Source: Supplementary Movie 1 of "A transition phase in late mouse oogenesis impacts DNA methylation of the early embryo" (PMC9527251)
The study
The authors compare fully grown mouse germinal vesicle oocytes (GVOs) sorted by chromatin arrangement with Hoechst. NSN (non-surrounded nucleolus) oocytes have diffuse chromatin with a few dense dots; SN (surrounded nucleolus) oocytes have a closed ring of dense chromatin around the nucleolus; INT (intermediate) oocytes have a partial ring.

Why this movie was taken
To follow chromatin in a living oocyte sorted as NSN during in vitro maturation (IVM), in medium without the maturation inhibitor IBMX. The oocyte, from an F1 hybrid female, was injected with H2B-YFP mRNA; the YFP-tagged histone (green) marks chromatin and avoids repeated UV exposure. Left panel: transmitted-light view (appears so; not stated). Right panel: H2B-YFP. Part of a neighbouring oocyte is visible at lower left. The printed clock runs from -150 to 80 min over 24 frames, about 10 min apart; what time zero marks is not stated. Scale bar 20 µm. A companion movie shows an SN oocyte.

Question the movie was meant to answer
How is the chromatin of an NSN oocyte arranged before and around germinal vesicle breakdown (loss of the oocyte nucleus), and does that arrangement change type beforehand?

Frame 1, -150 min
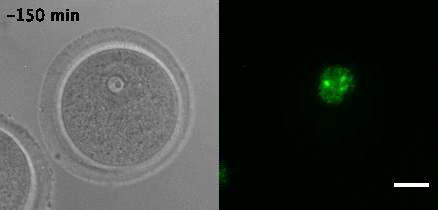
This fully grown mouse oocyte is arrested in prophase of meiosis I, with its chromosomes still inside an intact nucleus, the germinal vesicle. A granular cytoplasm stocked with maternal mRNA and protein surrounds it, and the clear shell outside is the zona pellucida. In other work, high cAMP holds CDK1 inactive during this arrest; without IBMX, cAMP falls, CDK1–cyclin B activates, the envelope breaks down and the chromosomes condense for the first division. Late in growth, oocytes usually silence transcription as chromatin gathers around the nucleolus (NSN to SN), and SN oocytes generally have better developmental competence. The experiment asks whether an NSN oocyte must pass through that rearrangement before losing its nucleus, or can resume meiosis directly.

For now the oocyte still appears arrested: the nucleus, lying off-centre, keeps a faint outline and a distinct round nucleolus, and H2B-YFP stays confined to a nuclear area about 20 µm across. The tagged chromatin is spread as a mottled network with a few dense foci, probably clustered pericentromeric heterochromatin. The brightest foci lie on either side of the nucleolar position, but no closed ring joins them, which fits the NSN sorting. Heterochromatin touching the nucleolus in places would not by itself make this SN.

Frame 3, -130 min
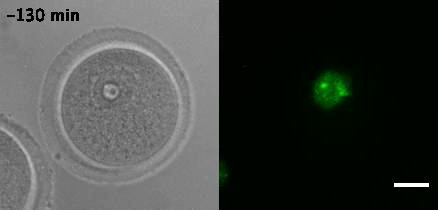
The germinal vesicle is still intact but is being pushed and deformed, while its chromatin stays NSN-like. H2B-YFP remains confined to the nucleus, yet the nuclear outline changes within minutes: a chromatin-filled bulge points out on one side at -140 min, and by -130 min that side has rounded up and a sharper beak projects from roughly the opposite side. The nucleus and its nucleolus have also shifted together by a few micrometres, partly toward the cell centre.

A pliable envelope is probably being buffeted from the cytoplasm. In other mouse oocytes, actin–myosin activity agitates the envelope and helps centre the nucleus, while microtubules also act on it; neither is labelled here. The beaks alone therefore do not show that breakdown has started.

The dense foci change position and sharpness, partly because the nucleus may rotate or leave focus. They still form no ring around the nucleolus, so nothing yet indicates a move toward SN.

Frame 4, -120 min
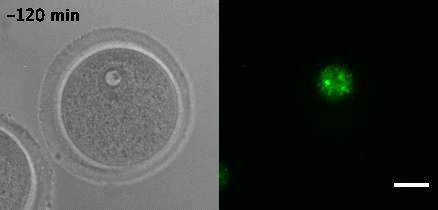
The germinal vesicle is still being jostled, and its deformation proves reversible: the beak has drawn back and H2B-YFP again fills a compact, rounder area. That recovery fits an elastic, intact envelope under changing cytoplasmic force better than the start of breakdown. The nucleus has also travelled about 4 µm, mainly outward toward the nearer cortex, so the earlier drift toward the cell centre was not sustained centring. The nucleolus went farther, roughly 8 µm, and now lies nearer the cortical side of the nucleus; the nucleus has probably rolled, or the nucleolus has shifted within it.

The chromatin shows several separate dense foci in a diffuse network, three of them prominent. They look sharper than before, but rotation into focus could explain this as well as early condensation. No rim of H2B-YFP encloses the nucleolus, even after its displacement, so the arrangement remains NSN-like.

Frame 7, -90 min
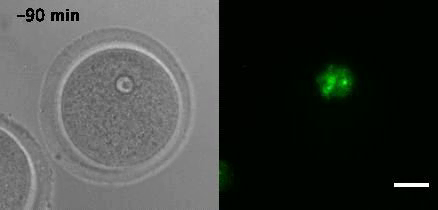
The germinal vesicle is still intact and still being turned and dented, without any lasting change in chromatin type. A narrow chromatin-filled protrusion appeared at -110 min on the side facing the cell interior, then withdrew by -100 min. By -90 min, H2B-YFP has a more angular outline with a fresh indentation, so the envelope is still yielding to shifting forces.

The chromatin mass has barely moved overall, whereas the nucleolus has travelled about 7 µm, from the cortical side of the nucleus toward its flank. This favours rotation of the nucleus, or movement of the nucleolus within it, over transport of the whole nucleus.

The foci on one side now merge into an elongated patch. Another compact focus overlaps the nucleolar position, probably heterochromatin above, below or against the nucleolus. Rotation could produce both views, so neither shows condensation. With no closed rim of H2B-YFP, the oocyte remains NSN-like. Its persistent nucleolus and confined chromatin give no sign of breakdown, although the nuclear outline is hard to trace in transmitted light.

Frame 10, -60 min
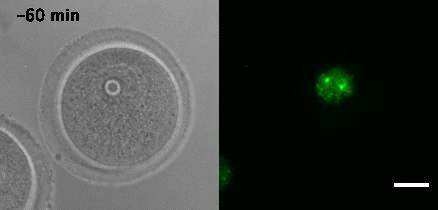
The germinal vesicle remains intact and is probably rotating, while its chromatin keeps the NSN pattern. By -80 to -70 min H2B-YFP shows two prominent foci. One probably comes from the elongated patch, which has become more compact; the other is probably the compact focus that overlapped the nucleolus at -90 min. If these stay the same two, the line joining them swings by roughly 65° between -80 and -60 min. The nucleolus moves about 7 µm from the flank to the middle of the nucleus and slightly beyond, mostly after -70 min, while the chromatin mass ends only about 2 µm from where it was at -90 min. The joint movement strengthens the case for the nucleus rolling, although tilt and changing focus prevent certainty.

The envelope still yields and recovers: the chromatin area becomes lobed and notched at -70 min, then is rounder by -60 min, when a faint nuclear outline is visible.

The two foci now lie on either side of the nucleolus, with finely mottled chromatin between and around them but no closed rim. The granular texture is no stronger than in earlier frames, so it gives no clear sign of condensation.

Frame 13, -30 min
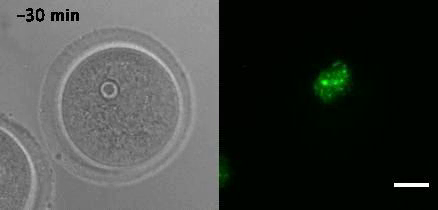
The germinal vesicle still seems intact, but it is now drawn out, while its chromatin shows no clear condensation yet. H2B-YFP stays compact and lobed at -50 min, then by -40 min becomes an oval about 23 by 16 µm that persists, with a changed outline, at -30 min. This is more elongated than at any earlier time, so either cytoplasmic forces are stretching the nucleus more steadily or its envelope is yielding more easily. Rolling an already flattened nucleus into side view would look similar.

The nucleolus makes 5–7 µm moves between frames, swinging from one side of the chromatin to the other, while the chromatin mass shifts only 1–2 µm each time. Internal turnover or rolling therefore continues. In the last two frames the nucleolus lies toward the cell interior, about 5–6 µm from the middle of the chromatin.

By -30 min one dominant focus remains, alongside a row of smaller ones and scattered fine grains. Refocusing could produce this as easily as early condensation, because the overall graininess has scarcely risen. The foci border only the cortical side of the nucleolus and form no rim around it, so no NSN-to-SN change is evident. The nuclear outline is hard to trace in transmitted light, but the nucleolus persists and the chromatin has neither dispersed nor collapsed, so breakdown is not established.

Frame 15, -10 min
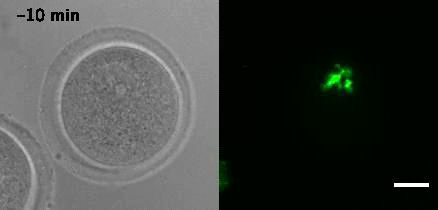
The oocyte has left prophase arrest: its chromatin is condensing and its nucleolus is disassembling, the expected result of rising CDK1–cyclin B activity, which is not measured here. At -20 min the nucleolus is still sharply outlined, lying on the inner side of the nucleus, while H2B-YFP appears to gather into coarser strands on the cortical side, away from it. The decisive change comes in the next 10 minutes. The nucleolus fades to a faint remnant, from roughly 10 to 6 µm across, and the chromatin draws into dense clumps together about 17 µm across. Total H2B-YFP hardly changes as the diffuse signal between the clumps is lost, so the histone-bound chromatin is being gathered up. Defocus could dim the nucleolus, but this makes real disassembly far more likely.

The clumps, probably groups of condensing bivalents, lie mostly between the remnant and the cortex without closing into a ring. This oocyte therefore appears to go from NSN-like chromatin into condensation with no visible SN stage, though 10-minute sampling could miss a brief one. A faint arc of nuclear outline curves along the cortical side at -20 min and, less surely, at -10 min, so condensation probably begins before the nuclear boundary is wholly lost. With no envelope marker, its exact moment is unresolved.

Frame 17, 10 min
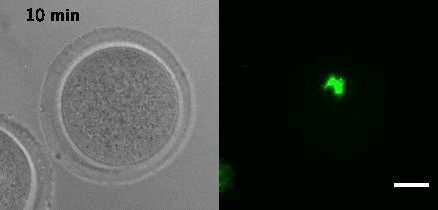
The oocyte has now almost certainly lost its germinal vesicle and is gathering its chromosomes for the first meiotic division. By 0 min the nucleolar remnant and the last faint arc of nuclear outline are gone, and neither reappears, so time zero probably marks germinal vesicle breakdown.

H2B-YFP draws together from separate clumps about 17 µm across, through a partly joined cluster at 0 min, to one bright, bent mass about 12 µm across at 10 min. Continued compaction of the bivalents and their crowding together probably both contribute. In other mouse oocytes, microtubules growing from acentriolar organizing centres collect the chromosomes after breakdown; no spindle is labelled here. The mass also shifts about 3 µm toward the cell centre. Its cortical edge pulls in by about 4 µm, but its inner edge advances by about 3 µm too, so the group is probably being carried inward as well as compacted.

The bent shape is not a late SN ring: it encloses no nucleolus and forms only after the nucleolus disappears. That supports direct entry from NSN-like chromatin, within the 10-minute sampling.

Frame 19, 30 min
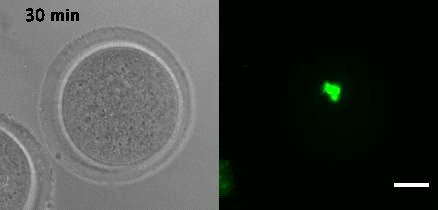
The oocyte is packing its chromosomes more tightly and still carrying the whole group inward, as expected in early prometaphase I. The concavity in the H2B-YFP mass fills in between 10 and 30 min, leaving a blunt, lobed cluster about 10–12 µm across. Individual bivalents cannot be resolved, so crowding, further condensation and a turned view could each contribute.

The cortical and inner edges both advance about 3 µm while the cell stays in place, so this is real displacement rather than shrinkage of one side. Most of the inward travel, about 2 µm, comes by 20 min; in the next 10 minutes the cluster moves less than 1 µm inward and nearly 2 µm sideways. It remains roughly 9 µm off the cell centre. In other mouse oocytes, microtubules around the chromosomes build the spindle near where the nucleus broke down, and cytoplasmic actin also acts on it. A young microtubule ball is probably holding and moving this cluster, but neither polymer is labelled. No aligned metaphase plate is evident yet.

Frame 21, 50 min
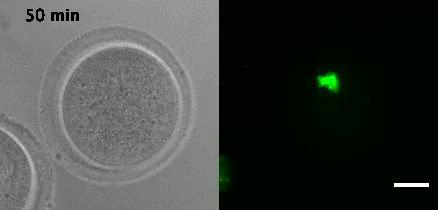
The oocyte keeps its chromosomes in one compact group but reverses their direction, so the inward travel seen up to 30 min was not sustained centring. The H2B-YFP cluster moves only about 1 µm by 40 min, then about 5 µm toward the nearer cortex by 50 min, ending roughly 15 µm from the cell centre, while the cell outline stays nearly in place. Unequal forces on a young, still poorly anchored spindle could produce this, as could cytoplasmic flow or the oocyte turning inside its zona. In other mouse oocytes, actin-driven spindle migration to the cortex comes hours later, so this is probably not that programme.

A notch reopens on one side of the cluster, leaving it hooked, then wedge-shaped, still about 11–12 µm across. The chromosomes are probably being rearranged or turned, not decondensing, because their H2B-YFP stays dense. They form no clear metaphase plate, which fits continuing prometaphase I.

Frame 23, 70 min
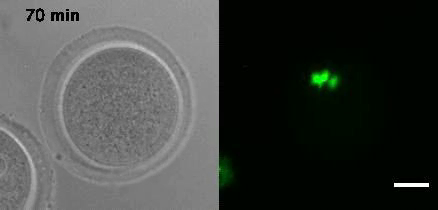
The oocyte is loosening its tight chromosome group, as expected while bivalents are still being sorted on an immature spindle. H2B-YFP stays in one hooked mass with little displacement at 60 min, the hook's limb already dimmer than the rest. By 70 min it has opened into a lobed main group about 11 µm wide and a smaller, dimmer clump beside it, together spanning about 15 µm. The clump probably comes from the hook's protruding limb. Growing microtubules may be pushing or pulling bivalents apart, but a turned cluster with its bridge out of focus could look similar.

This is unlikely to be anaphase I: the groups are unequal, no metaphase plate came first, and meiosis I takes about 10 h after breakdown in other mouse oocytes [PMC7054987]. The cluster's outer and inner edges both move about 2–3 µm toward the cortex, so the whole group is displaced outward. It also spreads by about 3 µm along the cortex, where the main group shifts sideways and the clump's far edge stays put.

The neighbouring oocyte still shows a round nucleolus-like body, and its H2B-YFP still fills a broad, mottled nuclear area rather than condensed clumps. It therefore very probably retains its germinal vesicle, so resumption is not synchronous between these cells.

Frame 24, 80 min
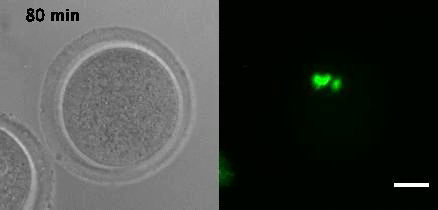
The oocyte is still in early prometaphase I, with its chromosomes condensed but incompletely gathered. The smaller H2B-YFP clump stays apart for a second frame, and the dark gap beside it is clearer. This makes a real separation more likely, though a bridge out of focus is still possible. The distance between their centres grows by only about 1 µm, to between 8 and 9 µm, a small change that gives no evidence of the steady parting of anaphase. One or a few bivalents have probably not yet been drawn into the main group by the young spindle.

The main group becomes a smoother, notched mass, not a metaphase plate. Both groups move about 1–2 µm inward, so the outward shift has not continued.

The neighbour's nucleolus-like body and broad, uncondensed H2B-YFP area persist. Over the whole movie, this oocyte kept NSN-like chromatin until it condensed, with no SN ring seen at 10-minute sampling. Resuming meiosis therefore did not visibly require that transition; whether the oocyte can complete it normally is not shown.

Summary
This mouse oocyte begins in prophase I arrest, with H2B-YFP chromatin confined to an intact germinal vesicle. In other work, falling cAMP activates CDK1–cyclin B, which dismantles the nucleus and condenses the chromosomes; none of these was measured here. From -150 to about -50 min the nucleus is repeatedly dented, recovers and probably rolls, while diffuse, NSN-like chromatin with a few dense foci persists. From -40 to -30 min the nucleus is drawn out without clear condensation. Coarser strands appear at -20 min. By -10 min the nucleolus has shrunk to a faint remnant and the chromatin forms dense clumps. The remnant and the last faint nuclear outline are gone at 0 min, so the germinal vesicle has probably broken down by then. The chromosomes gather into one mass by 10 min, moving inward until 30 min, then return toward the cortex, mostly by 50 min and further by 70 min. At 70–80 min a smaller clump lies apart from the main group, without a metaphase plate, which fits early prometaphase I.

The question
The movie answers this partly: clearly for this oocyte's visible pattern, but not for NSN oocytes generally. From -150 to -30 min the chromatin stays NSN-like, a diffuse network with separate foci, some probably touching the nucleolus but never joined into a ring. At -20 and -10 min it condenses into strands and clumps, mostly on one side of the nucleolus, which disassembles without an SN ring. In the companion SN movie, a dense chromatin shell around the nucleolus is obvious until -10 min, so a lasting shell should have been visible here. The bent mass at 10 min forms after the nucleolus is gone, so it is not SN. Thus no change of type is seen before breakdown. An earlier Hoechst time-lapse likewise found NSN chromatin almost static until breakdown [PMC4016838]. A brief ring between 10-minute frames, or a partial one hidden by focus or rotation, cannot be excluded. Breakdown is inferred, without an envelope marker.

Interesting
The nucleolus repeatedly moves 5–8 µm within 10–30 min while the chromatin mass usually moves much less, and the nuclear outline dents and recovers (-140 to -50 min). The nucleus is probably rolling under cytoplasmic force. Deformation is well supported, rolling moderately. Labelling the envelope and nucleolus in fast 3D imaging, with actin or microtubule inhibitors, would test this.

During and after gathering, the chromosomes move inward until 30 min, return outward by 50–70 min, and leave a smaller clump apart at 70–80 min. The young spindle may be poorly anchored and still collecting bivalents. The reversal is fairly sure; true separation is less so. The companion SN oocyte also keeps smaller clumps beside its main mass after breakdown, so a separate clump is not by itself an NSN weakness. NSN oocytes did spend longer in prometaphase in the earlier time-lapse [PMC4016838]. Tubulin and kinetochore markers in 3D, comparing NSN with SN oocytes and followed to anaphase, would show whether the drift or the clump matters.

The neighbour keeps a nucleolus-like body and broad, uncondensed H2B-YFP at 80 min, so it very probably retains its nucleus and resumption is asynchronous. Its chromatin class is unknown, because only its edge is visible. Timing breakdown in many classified oocytes, with a CDK1 activity sensor, would test whether class affects timing; the earlier time-lapse found breakdown about 17 min later in NSN than in SN oocytes [PMC4016838].

